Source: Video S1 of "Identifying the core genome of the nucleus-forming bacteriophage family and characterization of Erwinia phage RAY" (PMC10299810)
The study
The authors compare the genomes of a group of large bacteriophages and use light microscopy and cryo-electron tomography to study how one of them, RAY, replicates in its host, the plant-pathogenic bacterium Erwinia amylovora.

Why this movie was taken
It is part of the work on what becomes of the bacterial chromosome during infection. Live Erwinia amylovora carry the bacterium's own DNA-coating protein H-NS fused to GFP (green), used as a marker of host DNA. Grey is brightfield. Phage DNA has no colour of its own here. In this study cells were grown on agarose pads and infected by adding RAY lysate at room temperature. Single panel, time-lapse, 9 frames; the frame interval and the time relative to phage addition are not printed or stated in the text available. The white bar at lower left should be 1 µm, going by the legend of the matching figure.

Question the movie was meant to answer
What happens to the host DNA, in amount and in position, over the course of RAY infection?

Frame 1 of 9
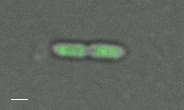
Two *Erwinia amylovora* sister cells, each about 2 µm long and still joined at a deep division constriction, have already segregated their chromosomes. A bacterium has no nuclear membrane; its chromosome is folded into a nucleoid by supercoiling, crowding and DNA-binding proteins. One of these is H-NS, which in other enterobacteria prefers AT-rich DNA, bridges segments of it and silences genes there, including foreign ones. H-NS-GFP fills the central body of each sister, with slightly denser patches, and is weak at the outer poles and the constriction, as expected for two separate, extended nucleoids. The patches may be local chromosome compaction or H-NS clustering, though they are near the limit of resolution.

RAY must turn this cell's resources into phage. Some large phages related to it enclose their replicating DNA in a protein shell and degrade the host chromosome. The experiment asks whether host DNA is lost, pushed aside or both. The reporter follows H-NS, so dimming could also mean bleaching or proteolysis, and spreading could mean release from DNA; H-NS might even bind phage DNA.

Both nucleoids still look normal, so the cells are either uninfected or too early in infection to show it. Attached phage cannot be resolved here.

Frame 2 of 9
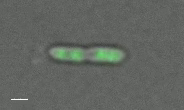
The left sister's nucleoid has resolved into two lobes: H-NS-GFP now sits in two masses about 0.8 µm apart, with a dimmer gap near the cell's middle where the signal was continuous before. The right sister still holds one broad, slightly uneven mass. Neither cell has clearly lost signal, so this looks like rearrangement of host DNA rather than destruction.

Two processes could open such a gap. Replicated chromosome halves separate toward opposite ends in growing enterobacteria, and the pair looks marginally longer, which would fit continued growth. Alternatively, an early phage compartment could be pushing the chromosome aside; in nucleus-forming *Pseudomonas* phages, a tubulin-like spindle centres the phage nucleus at mid-cell. Ordinary segregation remains at least as likely, because the gap is narrow and nothing distinct is visible within it. A gap that widens while the lobes shrink would favour infection.

The sisters remain joined, with the constriction free of H-NS.

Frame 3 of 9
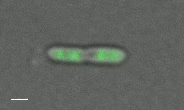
The right sister's chromosome shows a two-part form more clearly: H-NS-GFP has gathered into a compact mass near the constriction and a broader one toward the outer pole, with a shallow dip between them that was already faintly present in the first frame. The left sister keeps its two lobes at about the same spacing, but the gap between them has become shallower, so nothing there appears to be expanding and driving host DNA apart.

Sisters share a cell-cycle history, so similar splitting in both would fit ordinary chromosome segregation, although patterns that strengthen and fade from frame to frame could also be reversible shape changes in a flexible nucleoid. The pair has lengthened again, by about 0.15 µm, mostly in the right sister, which suggests continued growth. Infection of both cells could still produce a similar pattern, and early infection need not stop growth at once.

H-NS-GFP in the left sister is as bright as before and its total is slightly higher, so nothing yet suggests loosening of H-NS from DNA or loss of host DNA in either cell.

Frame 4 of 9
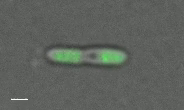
The right sister's host DNA is drawing away from the constriction: the inner edge of its H-NS-GFP mass has moved about 0.2 µm toward the outer pole. In the space it left, a round, brightfield-dark body about 0.5 µm across, only faintly visible before, now stands out without H-NS. This is the first sign favouring infection. The body could be a phage nucleus, whose protein shell would exclude H-NS and take up room once held by the chromosome, but a vacuole-like inclusion, septum optics or a focus change could also darken that spot.

If the septum is still open, the pair shares one cytoplasm and the body lies near its overall middle.

The left sister's two lobes have merged into an even mass and the right sister's dip has faded, so the splitting I favoured as segregation was not lasting. H-NS remains plentiful in both, arguing for displacement before any large loss of host DNA.

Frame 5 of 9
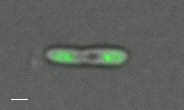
Host DNA is now retreating from the constriction in both sisters. The left sister's H-NS-GFP, which reached almost to the constriction, has pulled its inner edge back about 0.4 µm and gathered into a shorter, denser mass; the right sister's edge has shifted only slightly further. The H-NS-free zone between them has grown from roughly 1.1 to 1.6 µm while the pair barely lengthened, so growth cannot explain it.

The dark body persists in the same place, looks darker and is slightly longer, by about 0.1 µm, making a passing focus effect less likely. If it is a phage nucleus, its visible core alone still does not account for the clearing: the compartment may be larger than its dark part, or the nucleoids may be condensing by themselves. In *E. coli*, blocking transcription or translation contracts the nucleoid within minutes (PMC4488752), so a phage shutdown of host expression could contribute. Retreat on both sides would fit a shared cytoplasm, though separate infections remain possible.

Both masses remain bright, so concentration and displacement still explain more than destruction.

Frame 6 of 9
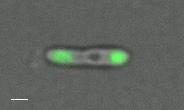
The right sister's host DNA is being packed into its outer pole. The inner edge of its H-NS-GFP mass has retreated by another 0.4 µm or so, its outer edge has advanced about 0.1 µm into the cap, and the mass is now shorter and much brighter. Condensation in place would not carry the outer edge poleward, so displacement now seems to be acting alongside compaction, though a brighter mass also looks slightly wider. The signal summed over each sister is still rising, so H-NS-GFP is being concentrated without loss and perhaps still being made; H-NS could nevertheless outlast some of the DNA it binds.

The dark body has enlarged by roughly another 0.1 µm, to about 0.6 µm along the cell, which strengthens the case for a growing phage nucleus. It lies on the right sister's side of the constriction, where the nucleoid moved most; the left nucleoid retreated only about 0.1 to 0.2 µm. Still, the H-NS-free zone is about 2.1 µm long, far more than the dark body fills, so cytoplasm probably occupies much of it and direct pushing by the visible body cannot be the whole cause.

The constriction is becoming shallower rather than deeper, suggesting that division has stalled. The pair still lengthens, but only in the right sister, which holds the body; the left sister has not grown since frame 3.

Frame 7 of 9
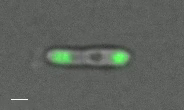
The left sister's chromosome is now compacting too. The inner edge of its H-NS-GFP mass retreats by about another 0.1 µm while its outer edge stays put, and the signal brightens as the mass shortens. The suspected phage nucleus has moved about 0.1 µm away from this nucleoid, so its visible part cannot be driving this retreat by direct contact. Condensation after a shutdown of host expression is one explanation. Crowding is another: in the related *Erwinia* phage Asesino, virion proteins collect between the phage nucleus and the host nucleoids (PMC11724907), and such material, unlabelled here, could take up the cleared space.

In the right sister the rapid packing has stopped. Its nucleoid keeps its size and its distance from the outer pole, and both the nucleoid and the dark body move away from the left sister by about as much as the pair lengthens, a little under 0.1 µm. Growth of this sister's envelope on the constriction side of the body could carry them along without any push between them; about 0.6 µm still separates them. The body is slightly fuller across the cell, hinting at slower growth close to the resolution limit.

Both masses remain bright and the H-NS-free zone is now about 2.2 µm long, so repositioning still outweighs any visible loss.

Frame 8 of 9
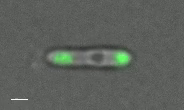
The left sister's host DNA marker is now declining: its H-NS-GFP mass is dimmer and patchier, its total signal is down by about a fifth, and it has shrunk by about 0.1 µm on the side facing the outer pole. Compaction alone should brighten a shrinking mass, as it did in the last interval, so this is the first drop in marker. It need not be a drop in DNA. H-NS may be released or degraded, or bleaching may now outrun a supply of new reporter that has stopped. Nuclease attack on the chromosome is possible but is not the expected course: RAY is reported to leave the host chromosome undegraded, unlike *Pseudomonas* relatives (PMC11724907).

The right mass still looks bright, but its core is at the top of the display range, so it cannot show a modest loss there. Its unsaturated margins have drawn in by about 0.1 µm, mainly on the inner side. That could be further tightening against the pole or the same dimming as on the left, so the two sisters need not differ.

Allowing for slight drift of the whole pair, the suspected phage nucleus has hardly moved. It is rounder and sharper but no longer than before, so the wider space between it and the right nucleoid again argues against direct pushing. H-NS remains excluded from the dark body.

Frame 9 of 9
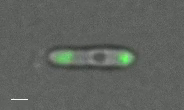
Both sisters now clearly lose host DNA marker, while what remains keeps its place. The left H-NS-GFP mass is fainter and smoother, with roughly another fifth of its signal gone. The right mass, no longer saturating most of its core, has lost at least a quarter and shows a small bright centre inside a paler rim. That rim still reaches as far into the outer cap as before, while the inner edge has retreated by about another 0.1 µm, so this nucleoid remains packed against its pole and has not drawn back from it.

A fall of similar size in both sisters is what bleaching would give, especially if infection has stopped new H-NS-GFP being made. The brightfield outline is as sharp as before, which makes defocus a weaker explanation. H-NS could also be leaving the DNA or be broken down, and freed protein spread thinly could fall below what the display shows. Chromosome degradation would give the same picture, but since RAY is reported to spare the host chromosome (PMC11724907), dimming alone is poor evidence for it.

The suspected phage nucleus remains H-NS-free, has stopped enlarging visibly and moves only with the drifting pair. Neither cell has lysed, and a compact host nucleoid still marks each end. Overall, H-NS concentrates toward the cell ends first, and its signal declines later.

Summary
The movie shows two joined *Erwinia* sisters whose chromosomes, marked by H-NS-GFP, are cleared from the middle of the pair and packed toward its ends. Frame intervals are unknown, so times are frame numbers. In frames 1–3, host DNA fills most of each sister, and its passing two-lobed pattern may be ordinary chromosome movement. In frame 4 a round, H-NS-free dark body stands out beside the constriction and the right nucleoid draws back from it; the left follows in frame 5. Through frame 7 both become compact and brighter, most strongly in the right sister, while the body grows from 0.4–0.5 to about 0.7 µm. In frames 8–9 the marker dims in both sisters without leaving the ends, and the body changes little.

The body is probably a phage nucleus, which in related phages encloses replicating phage DNA in a protein shell; nothing here labels it. Displacement and condensation probably both act on host DNA. The pair lengthened from about 4.3 to 5.1 µm, chiefly in the right sister, and neither divided nor lysed, so the final stage of infection is not shown.

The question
Partly answered. Position is clear: host DNA marker leaves the middle of the pair and gathers toward the outer ends. The H-NS-free zone widens from about 0.6 µm in frame 1 to 1.6 µm in frame 5 and 2.6 µm in frame 9, far more than the pair's lengthening explains. Amount is less certain. Summed marker signal rises by at least 40% up to frame 7, then falls by about a third by frame 9, back near its starting value. During the main clearing there is therefore no sign of loss. The late fall occurs in both sisters and could be bleaching, loss of H-NS or chromosome degradation. RAY is reported not to degrade the host chromosome (PMC11724907), and two compact masses persist to the end, so repositioning of a largely surviving chromosome is the better reading. Saturation of the right mass in frames 6–8, the lack of a DNA stain and the lack of an uninfected control leave it unsettled.

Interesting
1. The division constriction opens while only the right sister, which holds the body, elongates. Between frames 1 and 7 the width at the constriction rises from about 0.54 to 0.73 µm, and the right sister grows from about 2.2 to 2.8 µm while the left stays near 2.1 µm. RAY may block or reverse septation while envelope growth continues around the phage compartment. Moderate confidence in the shape change, low in the cause. Test: membrane dye and labelled FtsZ in infected and uninfected cells.

2. One visible dark body accompanies retreat of both nucleoids, with the left one responding a frame later. The sisters may share cytoplasm, letting one infection affect both; a second, unseen infection is possible. Low to moderate confidence. Test: photobleach free GFP in one sister and look for exchange, with a labelled phage shell protein to count compartments.

3. The cleared zone is over three times the body's length, and the left nucleoid retreats without touching it. Host shutdown may condense chromosomes, or ribosomes and new virions may fill the space; in the related phage Asesino, virion proteins lie between the phage nucleus and host nucleoids (PMC11724907). Moderate confidence that direct contact is not the whole cause. Test: DNA, ribosome and capsid labels, comparing infection with transcription or translation inhibitors.

